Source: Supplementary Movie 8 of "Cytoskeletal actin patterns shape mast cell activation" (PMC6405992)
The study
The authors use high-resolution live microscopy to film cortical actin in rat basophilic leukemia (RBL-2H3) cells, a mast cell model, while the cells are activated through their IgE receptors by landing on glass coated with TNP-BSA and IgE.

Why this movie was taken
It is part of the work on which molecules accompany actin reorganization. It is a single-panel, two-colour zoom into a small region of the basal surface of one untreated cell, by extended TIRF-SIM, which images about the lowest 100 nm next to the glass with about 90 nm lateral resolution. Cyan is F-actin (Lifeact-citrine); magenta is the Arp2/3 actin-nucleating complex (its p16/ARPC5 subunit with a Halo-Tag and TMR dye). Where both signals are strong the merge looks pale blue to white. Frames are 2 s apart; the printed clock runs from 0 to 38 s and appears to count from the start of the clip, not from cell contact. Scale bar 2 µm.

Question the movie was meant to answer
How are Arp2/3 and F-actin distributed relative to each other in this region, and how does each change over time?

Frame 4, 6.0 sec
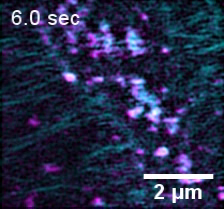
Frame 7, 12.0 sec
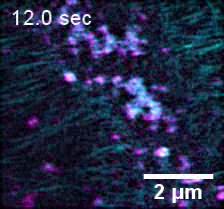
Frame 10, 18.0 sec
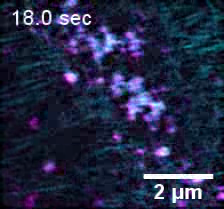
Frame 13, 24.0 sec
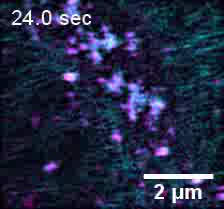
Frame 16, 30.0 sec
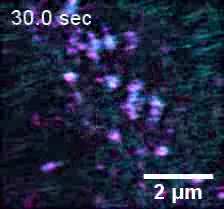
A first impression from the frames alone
An Arp2/3 punctum waits about 12 s before F-actin becomes visible. Seen: Arp2/3 appears by 6 s and strengthens, F-actin is clear only from about 18 s, then both grow and Arp2/3 levels off by 30 s. Most patches change in both signals within one 2 s frame, and the cortical-wave lead cited in the notes is only about 2 s. Inference: recruitment and activation may be separate steps here, with Arp2/3 held inactive or lacking an activator, a mother filament or primer. A neighbour farther out fades without F-actin, so the waiting state can also abort. Faint F-actin below display level could shorten the delay.

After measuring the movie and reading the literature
Arp2/3 spot brightens seconds before its actin
In one small spot under one mast cell, the actin-nucleating complex Arp2/3 rises several seconds before actin does, but faint actin is probably there from the start, and the paper already plots Arp2/3 leading actin on average.

What cannot be tested here comes first: the movie is a compressed merge of one cell, with no raw channels, no activators or inhibitors, and few births. Mechanism is therefore untested.

A small Arp2/3 spot appears in the fibre field below the band at 4-6 s and levels off near 28 s. The first reader saw F-actin only from about 18 s and inferred that Arp2/3 waits, inactive.

The lag is real but shorter, and a strict wait is unlikely for this spot. A disc-minus-ring measure agrees with the eye, but the spot is born in a dark gap between bright fibres that fill the ring. A fit on a local plane shows green stepping from about zero to 33-42 in the same frames as Arp2/3, and later to about 110. Artificial spots put through compression show that magenta leak is too small (6-13; at most 6% reach P1's 38) and that the final actin share from birth would be far too bright (83-85; 0 of 111 as low). So weak F-actin was probably present at once, at about 2-2.6 SD for one spot. Half-rise times differ by 4-8.5 s.

Delayed build-up from production and loss fits this spot better than strict proportionality, but a threshold model fits equally well. Evidence against my reading: a second spot, P2, holds Arp2/3 for the first 10 s with green at leak level, then gains actin. Production alone fails for it unless its actin began at the first frame. P2's birth is not filmed, and its half-rise lag is near zero.

Of 19 other clean births, none lags 4 s or more. The same score recovers 69-90% of injected 10-12 s lags, though those were placed in the fibre field, not the crowded band. The fading neighbour has the same early green share as the main spot, so an abort without F-actin is not shown.

Neither other movie tests it: the whole-cell one is sampled at 10 s and the leading-edge one has no comparable spots.

The paper states that F-actin quickly follows Arp2/3 and plots it (Fig 3e,f). Its CK666 figure has no Arp2/3 channel. In mast-cell waves Arp3 leads Lifeact by about 2.3 s, and held-inactive Arp2/3 is published at CG endocytic sites. What is left is single-punctum timing resting on two spots: low interest.

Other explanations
1. Discrete hold (Arp2/3 inactive or lacking an activator, then switched on). For: P2 stays at leak level for 10 s with Arp2/3 present and then changes share, which steady production does not explain; threshold fits work; such a hold is published at CG sites. Against: P1's probable early green (a hard-delay spot reaches it in 5-6%); 0 of 19 other births lag 4 s or more with a score that finds 69-90% of injected 10-12 s lags, although injections were in the fibre field and most births are in the crowded band. About 25% for P1; open for P2.
2. Display, compression or channel leak. For: lossy merged movie, no raw data; fibres mask weak green. Against: leak adds green rather than hiding it, and injected simultaneous signal is recovered. Explains much of the apparent length, not the whole lag. About 12%.
3. Structure sinking into unequal evanescent fields. For: both grow. Against (inference): a small depth difference cannot give a roughly threefold green rise for about 1.4-fold red after 12 s. Below 5%.
4. Cortical F-actin moving onto a pre-existing Arp2/3 spot. For: fibres rearrange around P1. Against: green becomes a matched-width spot, with pixel correlation up to about 0.9. About 5%.

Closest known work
Nearest: PMC6405992 (source, opened). Same cells, probes and order, averaged over patterns; left over is only the timing in single isolated puncta.
PMC11378572 (opened, passages): mast-cell waves; Arp3 precedes LifeAct by 2.32 ± 1.12 s, N-WASP and FBP17 2.6-2.8 s before Arp3. Same order, shorter lag, 2.2 µm ROIs in waves.
PMC5943408 (opened, passages): CG endocytic sites; ARP3 present before -35 s, F-actin later with CDC42, PICK1 holding Arp2/3 inactive. The proposed hold, in another system.
PMC5559269 (abstract only): switch-like Arp2/3 activation at a WASP/WIP threshold, yeast.
PMC5316839 (abstract only): HeLa actin patterns driven by Arp2/3.

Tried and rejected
Disc-minus-ring intensity: rejected as the lag measure because fibres in the ring hide weak green. Automatic linking: exploratory only. Clean-birth lags: 23 found, 2 at (90,16) and (90,22) are clock digits, P1 and P2 are two, 19 remain. P2 half-rise lag is near zero (-0.8 to +0.6 s) because its red also grows late, which goes against calling P2 delayed by that measure. Production model with P2 already active before the clip: failed. S6 tracks: 2 gained F-actin and 19 never did by a strict cut, of 530; channel leak and 10 s sampling make this no abort rate. S7 was not measured. Injection at a true 12 s lag with a step in red scored 4 s or more in 69%, so single long lags can be missed.

